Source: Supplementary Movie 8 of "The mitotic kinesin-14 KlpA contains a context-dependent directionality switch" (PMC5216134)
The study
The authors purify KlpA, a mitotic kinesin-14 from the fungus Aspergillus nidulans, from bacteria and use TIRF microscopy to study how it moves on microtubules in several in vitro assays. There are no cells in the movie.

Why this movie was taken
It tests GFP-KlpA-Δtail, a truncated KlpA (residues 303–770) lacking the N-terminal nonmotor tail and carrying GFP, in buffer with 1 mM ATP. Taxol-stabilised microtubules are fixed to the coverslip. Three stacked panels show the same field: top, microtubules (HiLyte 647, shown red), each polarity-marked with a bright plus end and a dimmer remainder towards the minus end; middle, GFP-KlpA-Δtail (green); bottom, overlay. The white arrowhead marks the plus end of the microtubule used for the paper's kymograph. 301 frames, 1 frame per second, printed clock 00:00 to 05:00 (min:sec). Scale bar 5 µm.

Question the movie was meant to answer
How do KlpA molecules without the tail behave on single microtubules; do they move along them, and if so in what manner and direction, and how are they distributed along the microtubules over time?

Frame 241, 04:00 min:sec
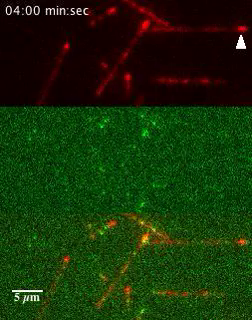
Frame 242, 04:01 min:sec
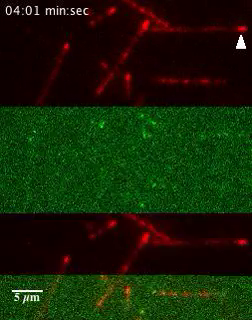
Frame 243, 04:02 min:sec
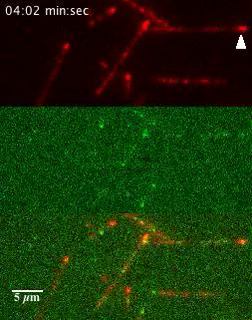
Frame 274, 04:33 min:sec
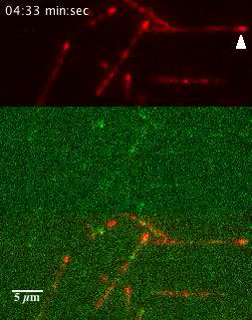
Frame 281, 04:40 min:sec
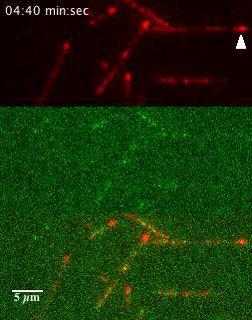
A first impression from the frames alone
A motor group may pause where two microtubule ends meet, switch tracks and run on. Seen: signal builds at this meeting point as the first runner arrives (232-234 s), holds for about 30 s, then a spot leaves along the central microtubule at 266 s and travels about 12 µm toward its minus end at about 0.35 µm/s while the tip largely empties. Inference: the same group changed tracks. With no tail to supply a second microtubule site, a transfer would need several sets of heads in one particle, so this would be independent evidence for a multimotor cluster. It also shows how minus-end transport can produce a false 'plus-end cap' on a neighbour.

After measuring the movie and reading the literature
A motor cluster changes microtubules at a junction
In one event, a bright clump of tail-less kinesin-14 motors ran to the end of a microtubule, a bright signal stayed for about half a minute where that end met a second microtubule, and a bright clump, probably the same one, then ran off along the second.

The decisive test, two-colour labelling to show that the same motors make both legs, cannot be run on this movie, and there is one event. Within that limit, the event is real.

The paper shows single tail-less KlpA dimers diffusing, and mentions rare brighter particles, presumed aggregates, that run to minus ends. One of them is the white-arrow track of Fig. 3d. The question is what it does next.

It crosses the arrowed microtubule at 0.33 µm/s and arrives at frames 229-234 where that minus end meets the central microtubule. The junction signal rises from about 490 to about 2140, stays up for some 31 s without a dark frame, and falls to 367 as a spot departs. That spot runs 13 µm toward the central minus end at 0.36 µm/s and extrapolates back to the waiting point at frame 264.3. It is the only strong directed run found on the central microtubule. The joined kymograph shows a line, a pause and a line. The wait was 0.37 µm from where plus-tip signal later collects, level with the arrowed axis: an abutment rather than the extreme tip.

Several measurements speak against a single unchanged group. Signal was already near the junction before arrival, and the held spot shifted during the wait. The outgoing spot fades to about 1250, and its speed varies. The tip refills late with no runner arriving. A second particle lay on the path in frames 260-265, though signal stays at its position after the runner passes.

The best account is a cluster that changed tracks, at least in part (about 80%). The count is 1 transfer from 1 assessable minus-end arrival; the same cluster crossed an earlier junction region without switching. In Movie 3 the one full-length aggregate stayed at its minus end over 150 s, but that is another construct with no evident second track. Motor number, what held the cluster and how it crossed are untested, and switching does not by itself prove several motors, because a dimer's two heads or diffusion across touching lattices could bridge.

Nearest known: processive kinesin-14 clusters, tail-less ones included, that dwell at minus ends (PMC6037785), and vesicles passing between microtubules at ends in axons (PMC7873188). What is left as new is one tail-less kinesin-14 cluster leaving a dwell along a second microtubule. Supp. Fig. 6a was not viewed and the main in vitro switching paper could not be opened.

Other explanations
1. Complete exchange: arriving motors release or bleach and junction-resident ones leave. For: signal at the junction before arrival, late refill to 1244 ± 69 with no runner, and the incoming runner itself began near a signal-rich plus tip (794-1231 in frames 155-186). Against: rise timed to arrival, no dip in 234-264, prompt loss at departure. About 14%. Partial exchange cannot be excluded and is counted under the best explanation.
2. The outgoing runner is the second particle of frames 260-265 and the held group vanished at that moment. For: it lay on the same path. Against: signal at about 10 px persists after the runner passes (24.5 ± 4.0 in 271-275; 1.3% of quiet five-frame windows are as high), so it seems to have stayed. About 5%.
3. Bleed-through, noise, drift or splicing: the track moves over fixed microtubules and no green frames repeat. Below 1%. Overlay-panel glitches at 01:56, 01:57 and 04:01 are in a panel not used.

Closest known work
Nearest opened: PMC6037785 (passages): HSET-tubulin and motor-quantum-dot clusters run processively and dwell at minus ends (25 ± 8 s for tubulin clusters; quantum dots 37 ± 16 s full-length, 7 ± 2 s delta-tail). Same: tail-less kinesin-14 clusters run and dwell. Left as new: after a dwell at a junction, departure along a second microtubule; not in the passages read.
PMC5216134 (source, opened): same runner and aggregate reading, no transfer.
PMC7873188 (opened, passages): vesicle precursors in C. elegans axons pause at microtubule ends and pass to a neighbour. Same sequence; differs in being in vivo, cargo-bound, polymer unresolved.
PMC3573032 (opened, passages): simulated cargo switching at filament crossings, chiefly actin and myosin.
PMC5852081 (opened, passages): processive kinesin-14 OsKCH2; no track switching in the passages returned.
PMC2934746 (Schroeder 2010): not in the open collection, so earlier in vitro switching work was not read.

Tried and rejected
Automatic tracking jumped once to the oblique microtubule (frame 224), so fixed-path kymographs were used there. Outgoing run as the second particle: disfavoured. Other transfers: a slower second runner reaches the oblique junction region only at about 296-301, too late; the outgoing runner nears the central minus end as the movie ends, so dwell at an isolated delta-tail minus end could not be measured. Of 134 lattice points only the junction and three points of one persistent site on the lower microtubule ever exceed a 30-frame mean of 1700. Stoichiometry not attempted: no single-GFP calibration, compressed 8-bit video. Supp. Fig. 6a kymographs left unviewed.

